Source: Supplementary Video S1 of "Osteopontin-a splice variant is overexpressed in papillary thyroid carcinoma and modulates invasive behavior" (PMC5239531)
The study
The authors measure osteopontin (OPN, a secreted matrix protein) and its splice variants OPNa, OPNb and OPNc in thyroid tumours and cell lines. They then stably overexpress each variant, or an empty vector (EV), in two human thyroid cancer cell lines, c643 and 8505c, and test how the cells behave.

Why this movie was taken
It is a representative recording from the motility assay, with 8505c cells stably expressing OPNa (or carrying EV, if it is Video S2). Cells were plated sparsely in a µ-Slide 4 Well Ph+ and individual cells were tracked in ImageJ. Single greyscale panel, apparently transmitted light; no fluorescent marker is described. The printed clock (h:min:s) runs from 0 to about 6 h over 73 frames, so about 5 min per frame; the paper describes 12 h of monitoring. No scale bar is given.

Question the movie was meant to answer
How do individual 8505c cells of this clone move over time, and how far do they travel?

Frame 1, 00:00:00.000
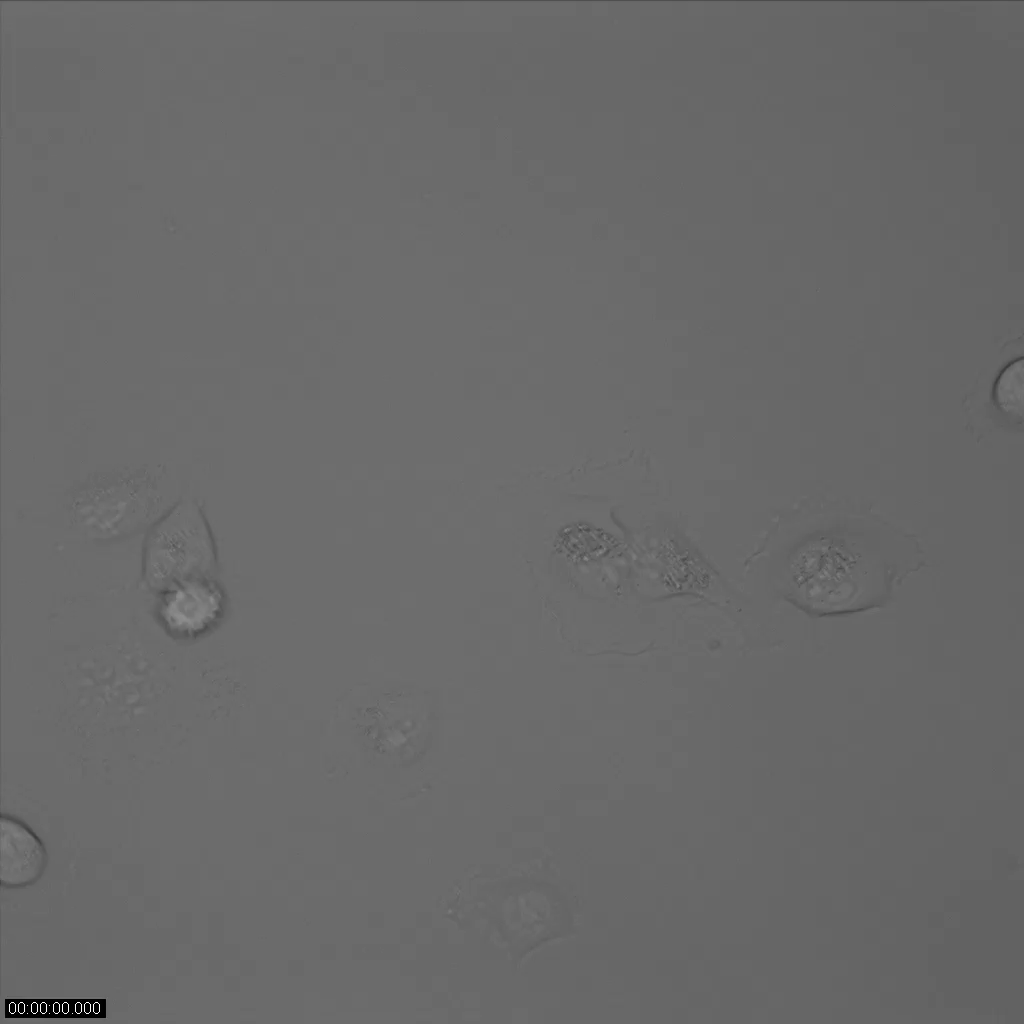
These are 8505c cells, a line from anaplastic thyroid carcinoma, crawling on a flat surface with few neighbours to block them. Such cells normally move by polymerising actin at the front into a thin lamellipodium, gripping the substrate through integrins, and using myosin contraction to pull the nucleus and rear forward. Osteopontin is secreted and, in other systems, binds integrins such as αvβ3 through its RGD motif, and CD44 (PMC1828067), so a cell making extra OPNa could alter its own adhesion and migration. The assay asks how far individual cells travel; whether this clone carries OPNa or the empty vector is uncertain, and only comparison with the other would show an OPNa effect.

Most of the roughly ten cells are already attached and spread, with broad, almost transparent lamellae around a thicker centre holding the nucleus and granules, probably vesicles and other organelles. Two central cells touch, their granules clustered beside the nuclei, and a neighbour has a ruffled margin on most sides and one smooth, thickened edge without ruffles, where protrusion is probably off and contraction dominates. At the left, a compact, rough-surfaced round cell abuts a tapered one; it could be in mitosis, poorly attached or dying. Two smoother rounded cells lie at the field's borders. One still frame cannot reveal direction or speed.

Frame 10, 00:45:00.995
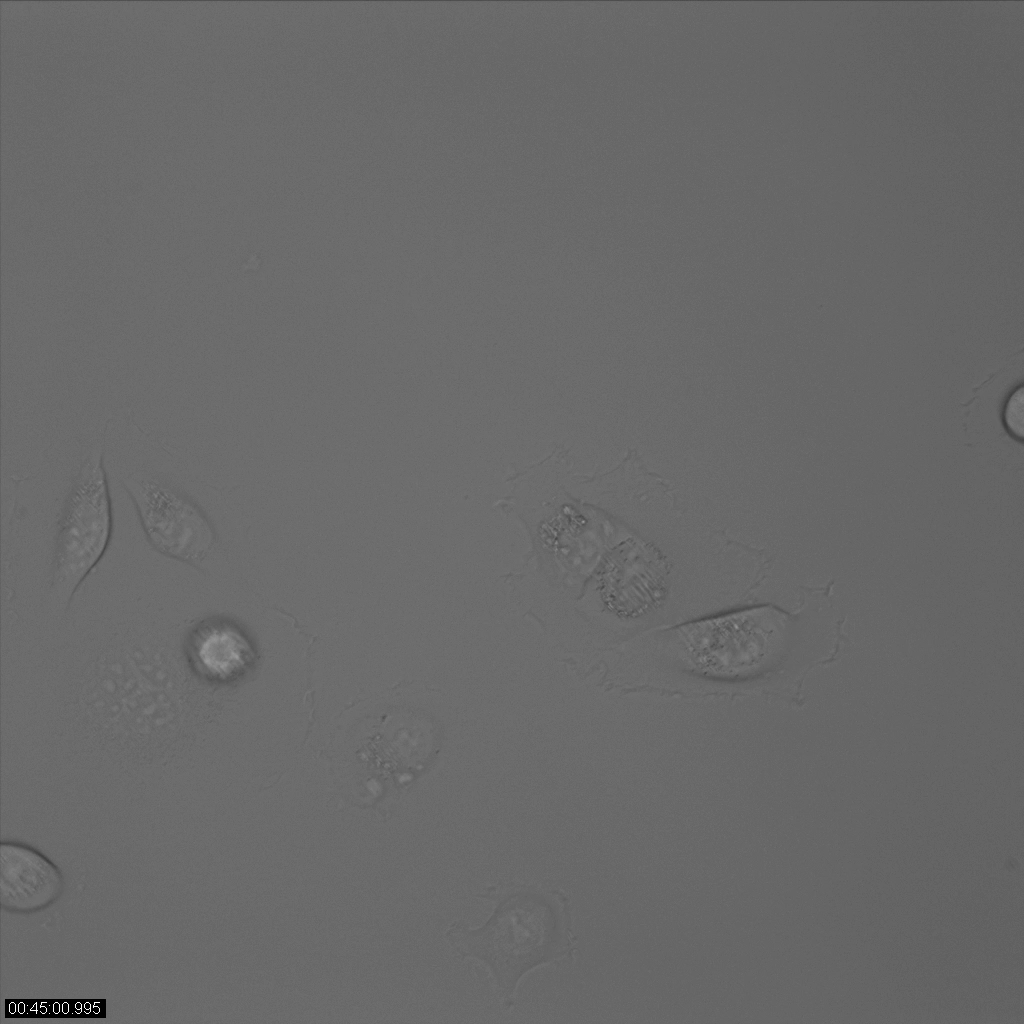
The spread cells are actively crawling and repositioning around one another. The two central cells stay in contact while turning by about two fifths of a full turn, so the one that began on the left ends below and to the right of its partner. Linked pairs in other systems rotate this way when each cell's front follows the other's rear, but shared tension could also do it. Their right-hand neighbour repolarises: a pointed process extends and shortens, then the body travels toward the pair behind a ruffled lamella, and its taut edge switches from the lower to the upper side, consistent with rearranged adhesions and myosin tension.

The bottom cell contracts to a compact, sharply outlined shape at about 10 minutes and has respread by 20, a brief pull-in that probably reflects a burst of contractility and not mitosis. At the left, the tapered cell leaves the round cell between about 15 and 20 minutes, presses against the flat cell, and then separates as that cell narrows into a spindle, possibly contact inhibition of locomotion. The round cell neither divides nor spreads, so its state remains unresolved. The broad, flat cell below barely advances; slow field drift probably accounts for part of the shared displacement.

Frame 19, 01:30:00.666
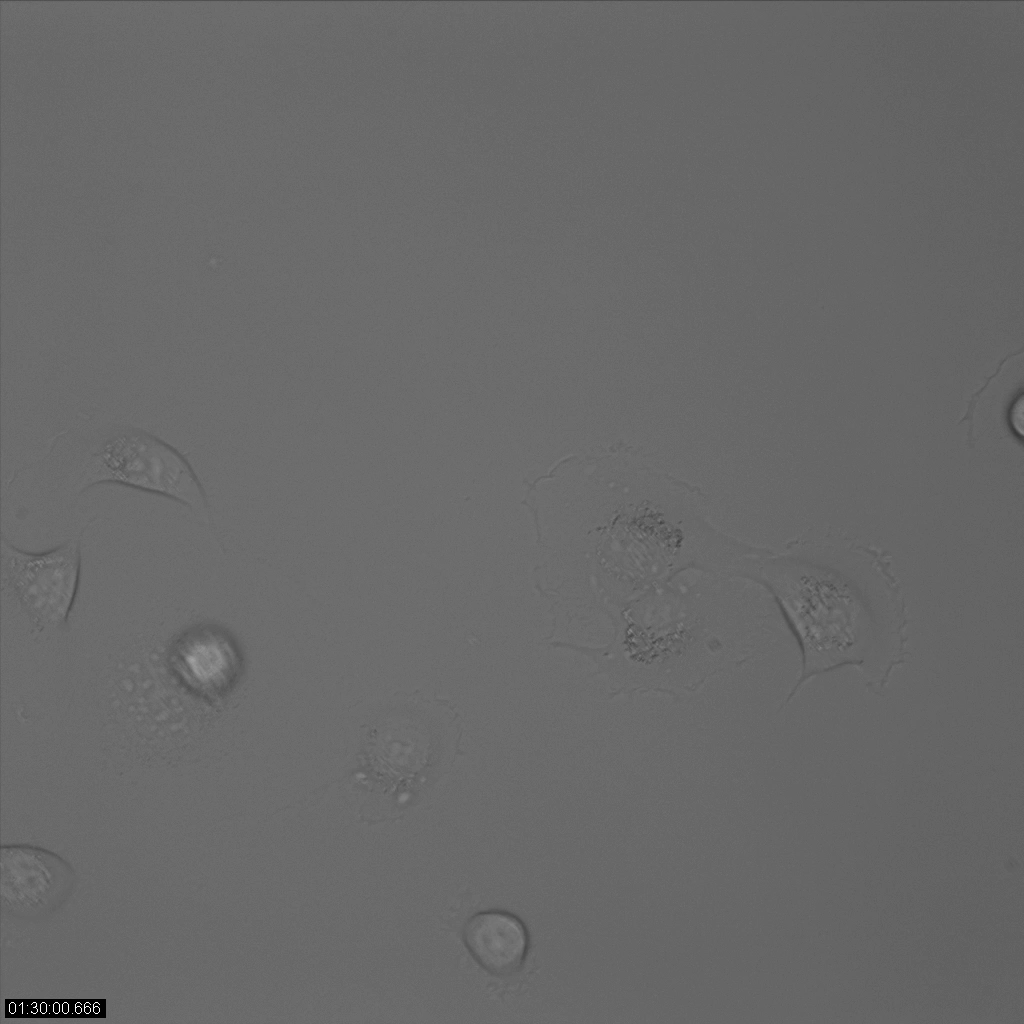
The central pair keeps turning about its shared contact in the same direction as before: the lower-right cell swings over the top while its partner passes to the bottom, about a third of a turn. That persistence favours coupled front-to-rear polarity over random jostling, although pull between adhesions may still contribute.

Their neighbour reverses. By about 60 minutes it raises a broad, ruffled lamella on its far side and then moves off, leaving a taut, concave rear and a thin bridge toward the pair. This fits contact inhibition of locomotion, with Rac-driven protrusion probably reoriented away from contact.

At the left, the former spindle cell widens and moves toward the border as the tapered cell arcs upward, so they separate further. The bottom cell elongates, respreads, then rounds abruptly between 80 and 90 minutes; mitotic entry or transient contraction could explain this. The lower-left border cell is flattening. The persistently round cell still has not divided, making an ordinary, brief mitosis less likely, though not excluded.

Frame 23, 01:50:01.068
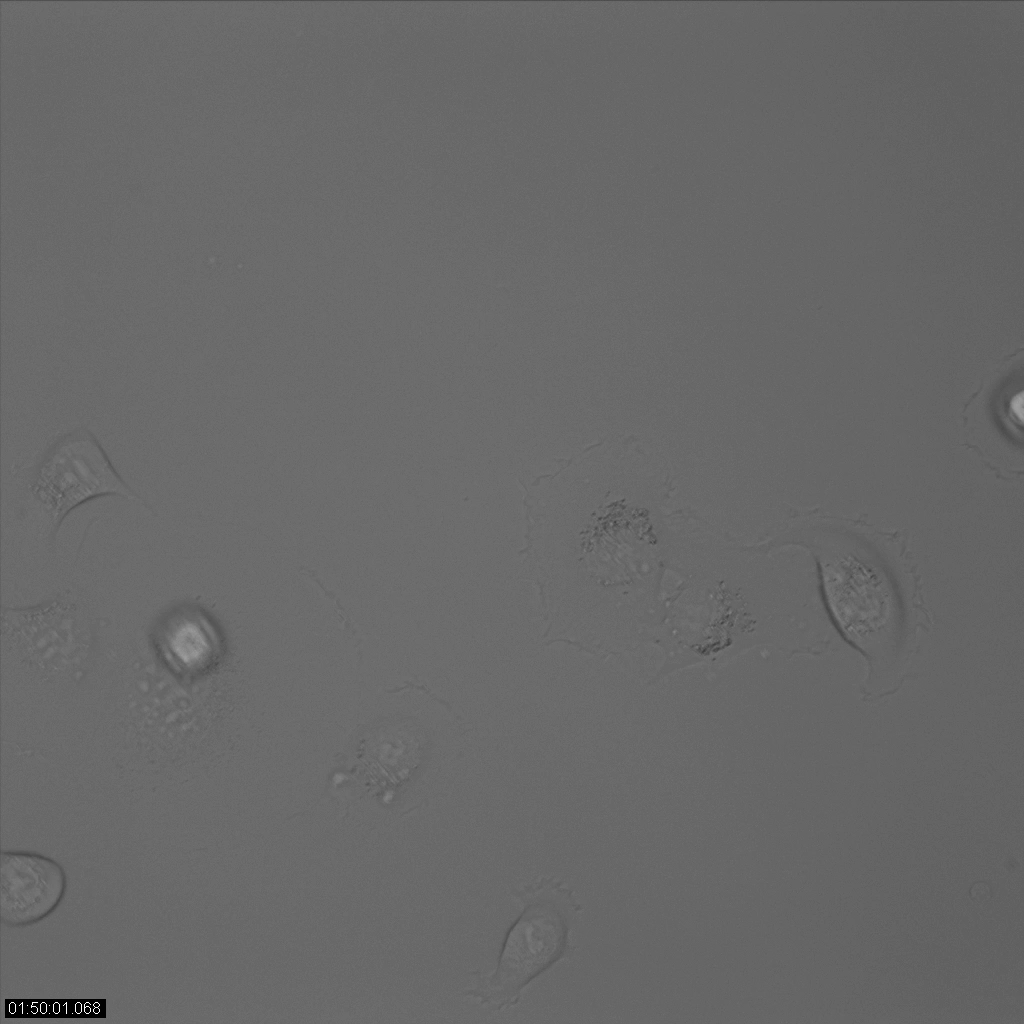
The bottom cell was contracting temporarily, not entering mitosis: it begins to respread at 95 minutes, draws in again at 100, then by 110 is polarised, with a ruffled front and tapered rear. Renewed actin protrusion probably outpaces myosin contraction along that axis.

The central pair keeps turning the same way, by roughly another tenth of a turn, but now as the bottom cell swings right and its nucleus moves away from its partner's. Coupled migration may therefore be loosening, though contact persists. Their neighbour still retreats, ruffled on its far side; it withdraws its lower processes into a smooth, bowed rear, while the upper bridge toward the pair remains, probably held by adhesion.

At the left, the tapered cell crawls toward the border, trailing a thin tail, and the former spindle cell loses its taut edge and flattens. The round cell shifts against the flat cell beside it without dividing or spreading, and the lower-left border cell regains a sharper, thicker outline, suggesting that its flattening has partly reversed.

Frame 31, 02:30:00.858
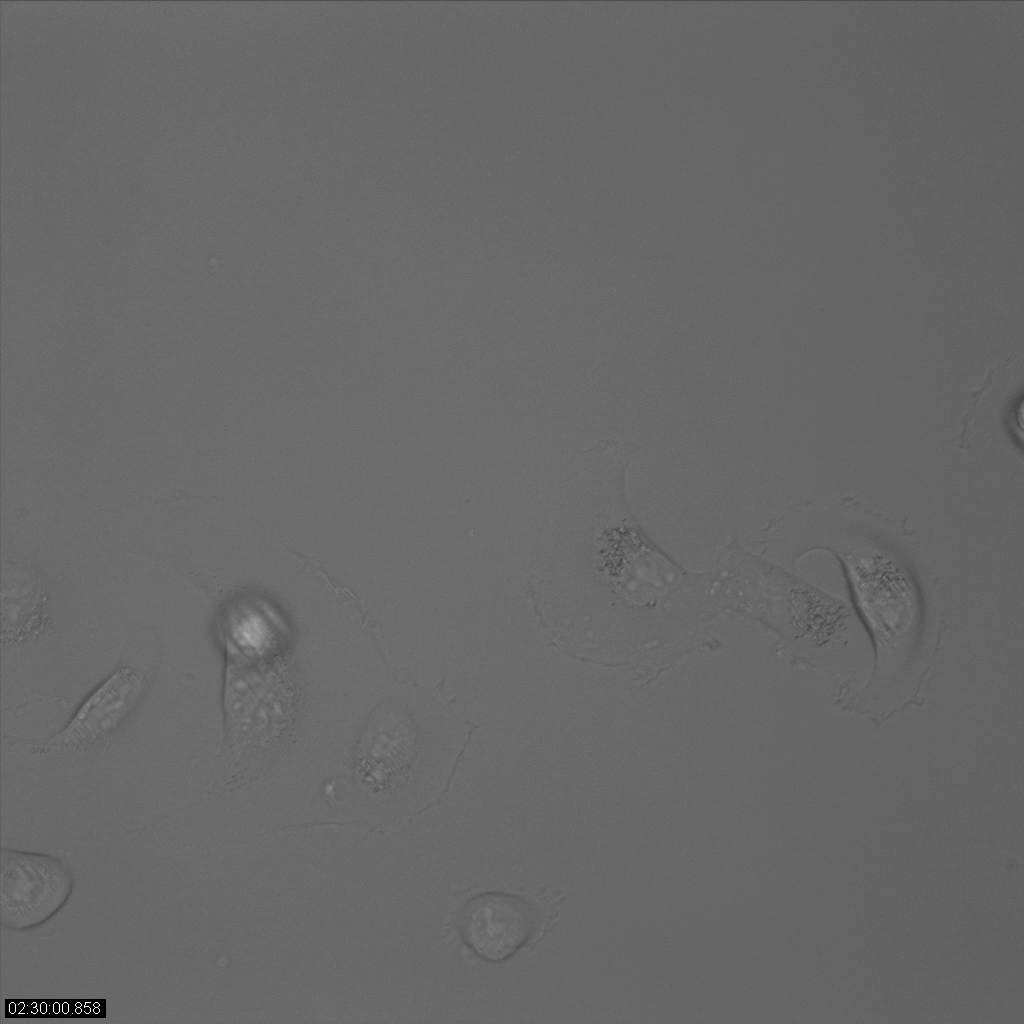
The central pair's coupled rotation gives way to separation. The right-hand cell elongates toward the neighbour ahead, its granule cluster leading, until it reaches that cell's taut rear, leaving a narrow connection to its partner. The partner's lamella extends the opposite way and its facing edge bows inward, suggesting opposed traction is stretching the junction. The neighbour advances only slightly, so the gap closes mainly because the follower catches up.

At the left, the tapered cell turns down along the border and flattens; the former spindle cell narrows again and crawls away from it, perhaps repelled by contact, though none is clear. The flat cell carrying the round cell then polarises: its far lamella stays extended, its rear pulls into a taut edge and both move together, faster near the end. The round cell is probably passive cargo.

The bottom cell extends its front, then retracts and rounds up within residual ruffles by 150 minutes. Its polarity is unstable, probably because protrusion and contraction keep trading dominance.

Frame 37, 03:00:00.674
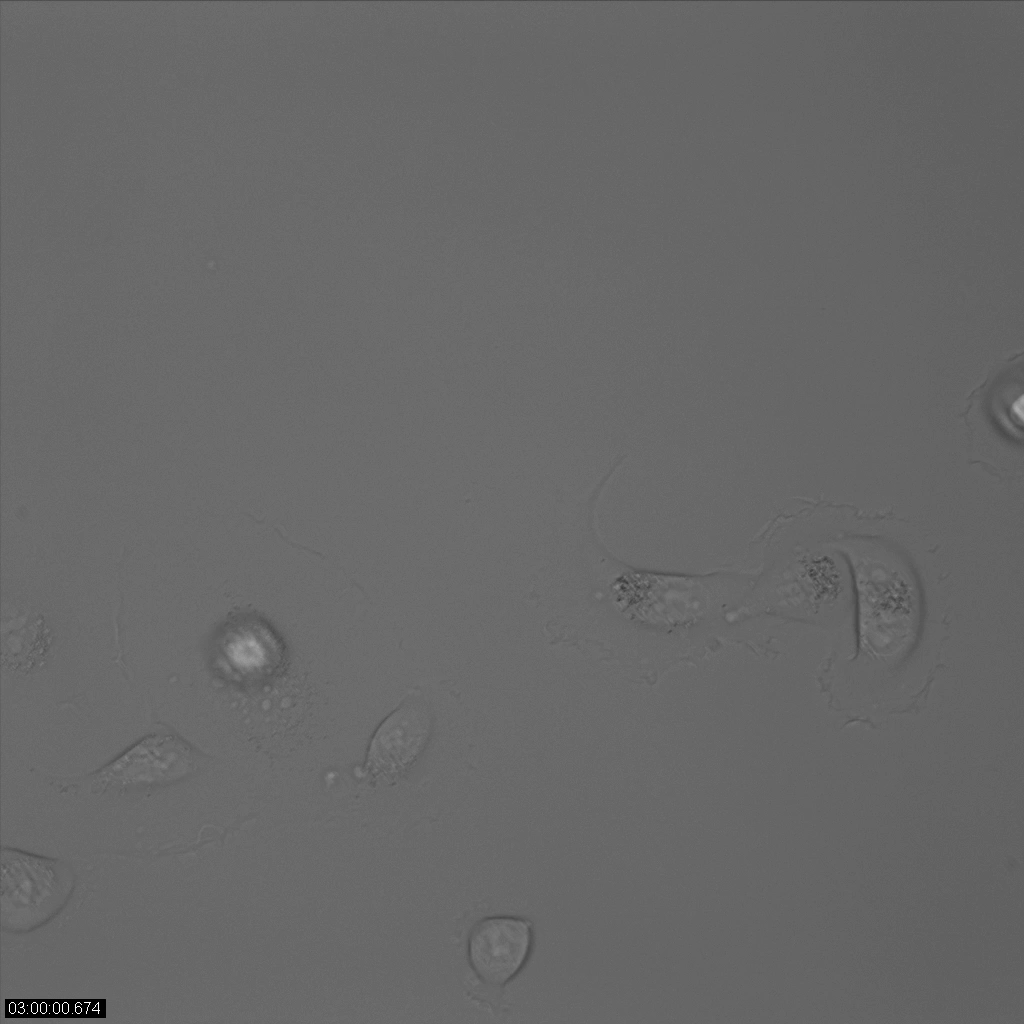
The right-hand member of the central pair has stopped following, and separation has stalled: the two nuclei, which had been drawing apart, come slightly closer again. It stays pressed behind the neighbour, which hardly moves; its granules shift upward as its body shortens. The partner turns until its long axis lines up with the narrow junction, its upper edge hollowing into a wide, smooth arc, as a free edge does when it is held taut between adhesions. The three cells probably now share tension, with the blocked front and the attached rear holding the middle cell in place.

The flat cell under the round one loses its taut rear within about 5 minutes and thins, ending its brief polarised advance; released contractility would explain that. The round cell slides toward it, still unspread. The broad cell beside it narrows into a thicker teardrop with a pinched pole, suggesting that contraction now exceeds spreading. The former spindle cell swings round, widens and advances, trailing a tail.

The bottom cell spreads by 155–160 minutes, contracts at 165, elongates, then compacts again at 180. These repeated cycles produce little net travel.

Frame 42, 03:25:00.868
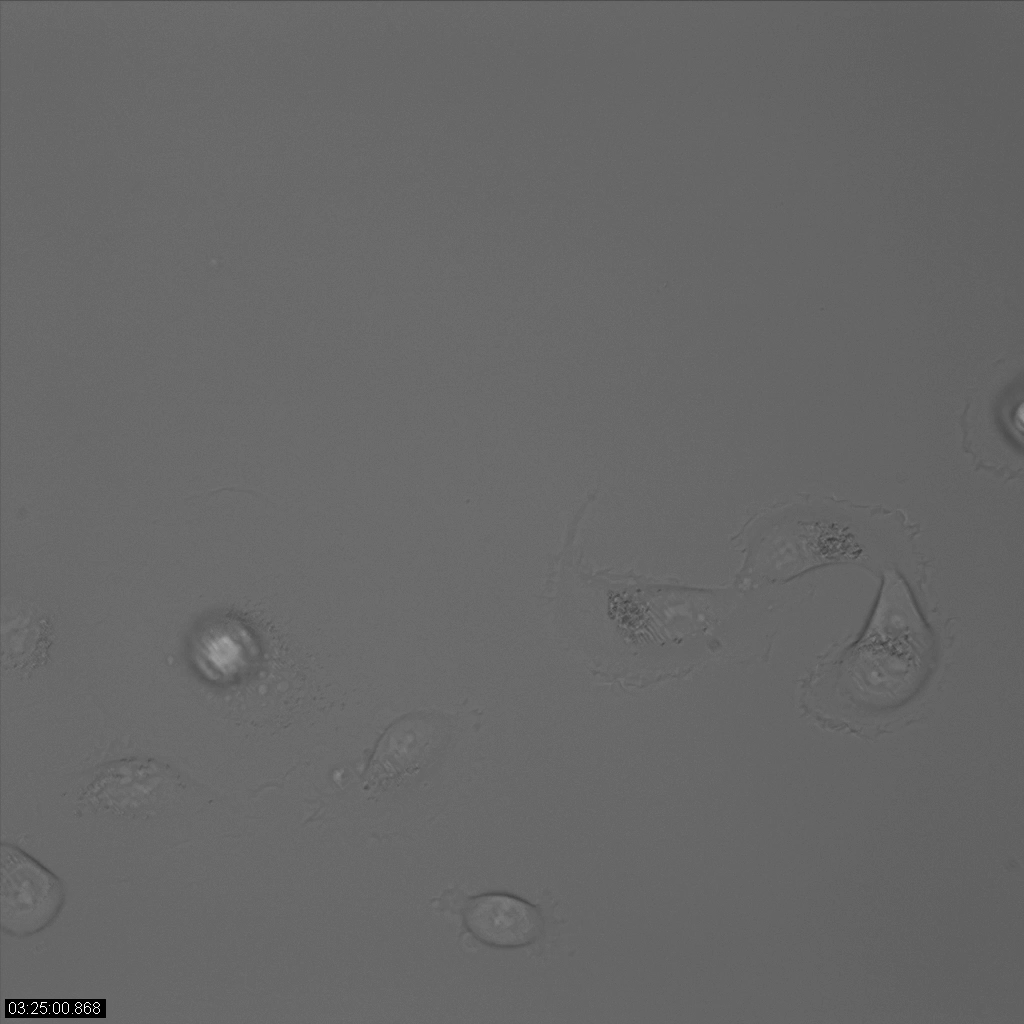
The blocked three-cell chain loosens from the middle cell outward. Within about 5 minutes the middle cell pulls in its lower side, whose edge becomes thick and sharp, and this opens a gap in front of the neighbour's rear, still taut. From about 15 to 20 minutes the neighbour repolarises: its body shifts downward behind a ruffled lamella and narrows to a tail still touching the middle cell's front. Contact inhibition of locomotion would fit, since in other cells protrusion collapses at the contact while Rac drives a new one on the free side (PMC4761371), though simple loss of adhesion under tension could also start it. The middle cell fans its lamella over the top, its lower edge now bowed inward, while its narrow junction with its partner holds. The partner's wide arc breaks up late into ruffled edges, suggesting some tension has been released there.

The bottom cell forms a tapered tail, releases it at about 20 minutes and jumps forward, then turns its long axis sideways. This stick-slip step, probably myosin-driven, adds modest net travel.

At the left, the former spindle cell and the teardrop cell both relax and flatten. The round cell shifts slightly leftward, still without dividing or spreading.

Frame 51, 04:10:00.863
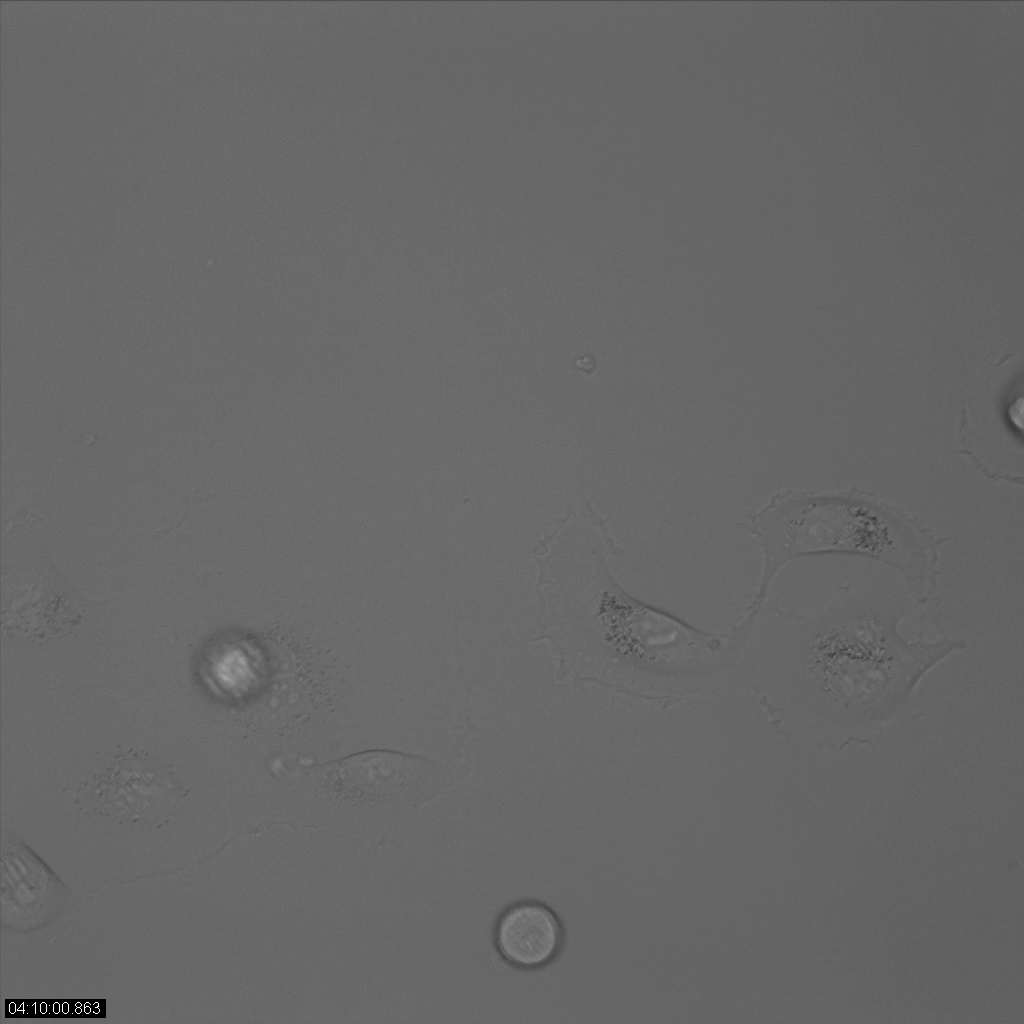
The right-hand neighbour pulls its tail out of the middle cell's front and spreads. Between about 5 and 15 minutes into the interval the tail shortens into the body, which flattens into a broad lamella that reaches back toward the central pair. The two cells may not fully part, because the middle cell's lower margin still seems to touch the neighbour's far side at 04:00–04:05. By the end the neighbour tapers to a point on that far side, with a concave edge that suggests renewed tension between adhesions.

Separation of the central pair resumes. Their nuclei move apart, the junction draws out into a thin tether, and both facing edges bow inward. Opposed traction is probably stretching a contact that still holds.

The bottom cell is already compact, with only short ruffles, from 03:35, and becomes a smooth sphere by 30 minutes (03:55), then stays round for at least 15. Its large branched nucleolus, visible through earlier contractions, also seems to lose its shape. This rounding outlasts its recent contractions, so mitosis is now plausible, but no division is visible.

At the left, the teardrop cell elongates and advances slowly behind a faint lower lamella, its upper edge taut. Of the small round bodies at its pole, the outer one drifted in and stuck at about 00:40–00:45, so it is attached debris and not a bleb. The persistently round cell remains undivided.

